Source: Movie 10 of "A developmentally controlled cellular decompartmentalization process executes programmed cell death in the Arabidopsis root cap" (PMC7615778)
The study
The authors use live confocal imaging of fluorescent reporters to follow what happens inside lateral root cap cells of Arabidopsis thaliana as they undergo developmentally programmed cell death, in wild type and in the smb-3 mutant.

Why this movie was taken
It follows relative pH in nuclei of a 4-day-old wild-type (Col-0) seedling, with no drug treatment described. The nuclei carry the ratiometric sensor pPASPA3::NLS-pH-GFP. Left panel: overlay of the two excitation channels (in the matching figure 405 nm is green and 488 nm magenta, so overlap looks white). Right panel: false-colour image of the 405/488 ratio, which reports relative pH; no colour key is printed, and the ratio images are made with an intensity-threshold mask. A sudden drop in nuclear 488 nm signal is the authors' sign of nuclear envelope breakdown. Maximum projection of 3 slices, registered to compensate for root growth. Printed clock 00:00:00 to 00:42:00 (h:min:s), 15 frames, about 3 min apart. No scale bar visible.

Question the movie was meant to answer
Does nuclear pH change in root cap cells as they die, and if so, how and when relative to nuclear envelope breakdown?

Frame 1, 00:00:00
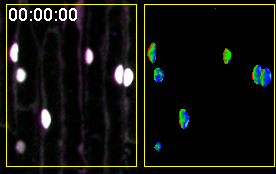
These are root cap cells near the end of their short life. In Arabidopsis, the lateral root cap sheathes the growing root tip, and SMB-dependent differentiation prepares its cells to die on schedule. PASPA3 is one of the death-associated genes that SMB promotes (PMC11556792), so nuclei carrying the sensor mark cells already prepared to die. Known execution involves vacuole collapse, loss of compartment boundaries and clearance of the corpse, including nuclear degradation. In a living plant cell, membrane proton pumps and buffering hold the cytosol and nucleus near neutral, while the vacuole and wall are acidic. Nuclear pores let protons equilibrate with the cytosol, so nuclear pH should largely follow cytosolic pH. The experiment asks whether that control fails before, with or after envelope breakdown.

The seven visible nuclei are compact and sharply bounded, and all retain 488 nm signal, so none shows the breakdown signature. Most share a similar ratio, with one-sided rims that suggest channel misalignment rather than pH gradients. The central nucleus already has a lower 405/488 ratio than the rest, so it may not be at baseline.

A cell bordering the central one has probably died already. Its thin peripheral cytoplasm and a swelling along it carry 488-rich sensor, unlike the more neutral strands of other cells, and no nucleus of its own is in view.

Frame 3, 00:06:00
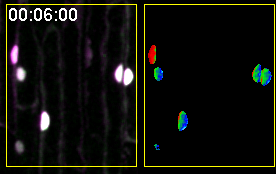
Two cells have begun dying one after the other, and in both the nuclear ratio shifts while the nucleus still holds together. In the central cell, the nucleus loses much of its 405 nm signal relative to 488 nm by 3 min, dimming but staying compact. By 6 min only a faint, elongated smear along the cell remains, meeting the 488 nm criterion for envelope breakdown and suggesting that sensor has leaked into the cytosol. The leaked sensor stays at the cell edge and the lumen stays dark, so the vacuole has probably not burst, although acid could quench sensor inside it. The loss from the ratio image reflects the intensity mask, not pH recovery. The uppermost left nucleus makes the same ratio shift between 3 and 6 min, still bright and sharply bounded.

The falling 405/488 ratio probably means acidification: in other Arabidopsis roots, pHGFP's ratio falls when acid is applied or the plasma membrane proton pump is inhibited (PMC9960406). Failing pumps or proton leaks from vacuole or wall could cause it here. An intact envelope would not block this, because pores pass protons while retaining the sensor. The other nuclei remain near baseline, so this is not field-wide bleaching. The central nucleus's lower ratio at 0 min suggests it had started early.

The 488-rich cytoplasm of the neighbouring cell fades too, as expected of an older corpse.

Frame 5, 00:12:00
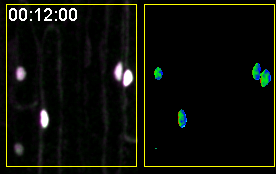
The upper-left cell now goes through the sequence seen in the central cell: nuclear pH control fails first, and nuclear containment follows. Its nucleus was already ratio-shifted but compact at 6 min. By 9 min it has abruptly lost most of its 488 nm signal and become a faint smear along the cell edge, the breakdown signature, and by 12 min only a diffuse trace remains. In both cells the ratio change is visible at least one frame before breakdown, so envelope rupture is unlikely to be its cause; one upstream failure, such as lost proton pumping or a smaller membrane leak, could drive both. Wholesale vacuole collapse is a poor candidate, because in another wild-type movie of this study sensor leaves the nucleus several minutes before it fills the vacuolar lumen.

The final fading probably combines dilution of escaped sensor, acid quenching and perhaps proteolysis, which this movie cannot separate. The central cell's remnant fades more slowly.

The five remaining nuclei stay compact, including the one beside the dying cell, so death does not spread at once to that neighbour. Its ratio has drifted slightly lower, and that of the inner right-hand nucleus less so, but both were partly saturated before and are dimming, so this is not yet a clear acidification.

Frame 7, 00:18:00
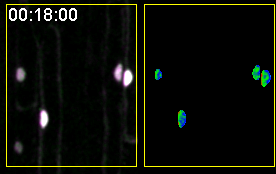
No further cell enters execution in these 6 min, so death is not sweeping through every prepared cell. The five survivors fit individually timed deaths, although the central cell did die beside a cell that seemed dead already, so local influence is not excluded. All five remaining nuclei stay compact. The nucleus beside the dead upper-left cell keeps much the same ratio about 9 min after that neighbour's breakdown, which weakens the idea that its earlier slight drift was the start of acidification.

This nucleus and the inner one of the right-hand pair do dim gradually, but both excitation signals fall together. The dying cells instead lost 405 nm signal first and then collapsed within a frame or two, so this is probably bleaching, focus drift or slow sensor loss; the brightest nuclei may be too near saturation to show it. The faintest nucleus falls below the ratio mask, leaving its pH unknown.

In the central corpse, the last sensor streak fades out by 18 min, roughly 12 min after breakdown, through dilution, quenching or proteolysis.

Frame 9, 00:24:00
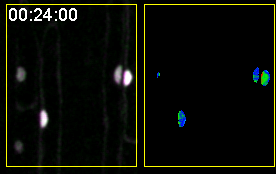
Five cells still hold their nuclei together, so no third death has begun; even the nucleus beside the upper-left corpse stays compact about 15 min after its neighbour's breakdown. Sensor signal keeps declining gradually, and more of that nucleus falls out of the ratio mask without any collapse.

The 405/488 ratio rises at 24 min in the inner nucleus of the right-hand pair, the nucleus beside the corpse and, slightly, the faintest one; the ratio image shows it more weakly in the lower bright nucleus. This is opposite to the dying cells' 405 nm loss, so it argues against acidification. Because separate cells change together in a single frame, a change in imaging is likelier than a shared alkalinization. The outer right nucleus changes little, but saturation could hide a shift.

The ratio image has no key, but the dying nuclei supply its direction: it moved one way as their overlay lost 405 nm signal, and it moves the other way here. The two displays agree, so the baseline cells are keeping their pH as far as this sensor can tell.

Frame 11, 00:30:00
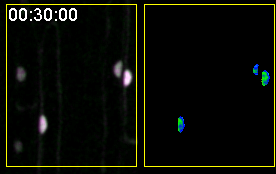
The five remaining cells still contain their nuclei and at least two move them, so these are alive with probably working cytoskeletons. The inner nucleus of the right-hand pair shifts along its cell by roughly a third of its length, mostly by 27 min, while its partner stays put. The lower bright nucleus glides steadily the opposite way. Cell walls barely move, so neither root growth nor registration explains these opposite shifts. In other plant cells, actin and myosin drive such movements, which probably happen here too.

The lower bright and outer right nuclei dim and turn slightly richer in 488 nm relative to 405 nm. This is the direction seen before the two deaths, but far weaker, shared between nuclei and not followed by collapse, so bleaching or lost saturation is likelier than acidification. The nucleus beside the upper-left corpse is intact but now below the ratio mask. Its ratio rise at 24 min reverses at 27 min and the inner right nucleus's partly does, which fits a brief imaging change rather than alkalinization.

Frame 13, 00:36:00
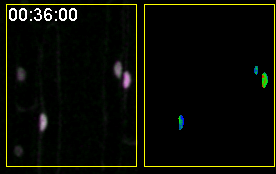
A third cell has probably entered execution: the outer nucleus of the right-hand pair shifts clearly toward 488 nm while still compact and sharply bounded. The change is modest at 33 min and distinct by 36 min, when 405 nm signal has fallen more than 488 nm signal. The ratio shift now spans most of the nucleus rather than one misaligned rim. If the sensor behaves like ratiometric pHluorin, this is acidification, again with the envelope apparently intact, so protons probably enter the nucleus from an acidifying cytosol through its pores. Breakdown would be expected next, but has not happened.

The inner partner and lower bright nucleus keep roughly their earlier ratios, so this is a cell-specific change, unlike bleaching or focus drift. My earlier bleaching explanation for the outer nucleus may therefore have missed the start of its shift.

The faintest nucleus moves along its cell farther than nearby walls shift, consistent with continued cytoskeletal transport there.

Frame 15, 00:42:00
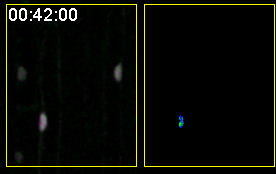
The third cell completes the sequence: its nuclear envelope gives way minutes after the nuclear ratio shifts. The outer nucleus of the right-hand pair, compact and 488-rich at 36 min, collapses by 39 min to a broad, faint blur with sensor trailing along the cell edge, and is undetectable by 42 min. Its shift was already modest at 33 min and distinct at 36 min, so the lead spans one to two frames, about 3 to 6 min as sampled, slightly longer than in the upper-left cell. Across all three deaths, probable acidification precedes breakdown, arguing that envelope rupture does not cause it. Whether acid helps trigger rupture, perhaps by activating hydrolases, or both follow an earlier failure of proton pumping or membrane transport remains open.

The inner partner keeps its sensor and shows no 488-rich shift, so its disappearance from the ratio map reflects the mask, and its neighbour's death has not drawn it into execution within these minutes. It also slips back along its cell. The faintest nucleus keeps travelling along its cell, so transport continues there.

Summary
In Arabidopsis, SMB-dependent differentiation prepares lateral root cap cells to die on schedule. Cells expressing the PASPA3-driven sensor are in that prepared state. Living cells hold cytosol and nucleus near neutral, and protons pass freely through nuclear pores.

Three of seven cells with visible nuclei died. In the central cell, the nucleus already had a lower 405/488 ratio at 0 min, lost much more 405 nm signal by 3 min, and met the breakdown criterion by 6 min. The upper-left nucleus shifted by 6 min and broke down by 9 min. The outer right nucleus shifted modestly by 33 min, distinctly by 36 min, and broke down by 39 min. Each nucleus was still compact when its ratio shifted, then collapsed into faint, spreading sensor that later disappeared. A cell bordering the central one had probably died before recording: its thin cytoplasm was 488-rich at 0 min, showed no nucleus, and faded by about 12 min.

Four cells kept compact nuclei to 42 min, some moving along their cells. Their gradual dimming without collapse is probably mostly bleaching or focus change. Vacuole, plasma membrane and proton pumps were not labelled, so what started each failure remains unseen. In the central cell, released sensor stayed at the edge and the lumen stayed dark; in another wild-type movie of this study, the vacuolar lumen fills several minutes after nuclear release. Wholesale vacuole collapse is therefore an unlikely first step.

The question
Partly, with a clear order of events. Nuclear pH probably falls before envelope breakdown: the 405/488 ratio drops in nuclei that are still compact at 3 min (central), 6 min (upper left) and 33 to 36 min (outer right). The 488 nm signal collapses by 6, 9 and 39 min. The lead is one to two frames, about 3 to 6 min as sampled; 3 min sampling allows it to be up to about 3 min shorter or longer, and the central cell may have started before 0 min. In other Arabidopsis roots, this sensor's ratio falls on acidification (PMC9960406), but without a calibration here I cannot give pH values. The mask and sensor loss hide pH after breakdown. The order argues against rupture causing the shift, but does not show that acid causes rupture.

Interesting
First, a neighbour's death does not promptly kill a cell. The outer right cell died by 39 min while its partner stayed intact to 42 min, and the cell beside the upper-left corpse survived over 30 min. Against this, the central cell died beside a cell that seemed already dead. Cell-intrinsic timing is likelier, but with few cells my confidence is low to moderate. Laser-killing single cells and timing neighbours' deaths would test it.

Second, released sensor disappears at different rates: within about 3 min of its first appearance in the outer right cell, about 6 to 9 min in the upper-left and about 12 min in the central one. The last death came when the recording was dimmer, which shortens its apparent time. Clearance or acid quenching may also vary; I have low confidence. A pH-insensitive nuclear marker and protease inhibitors would separate these.

Third, nuclei still move in cells prepared to die: the inner right nucleus slides back and forth along its cell, and the lower one glides the opposite way at 24 to 30 min, while walls barely move. Active transport probably persists; I am moderately sure. Actin and myosin inhibitors would test this.

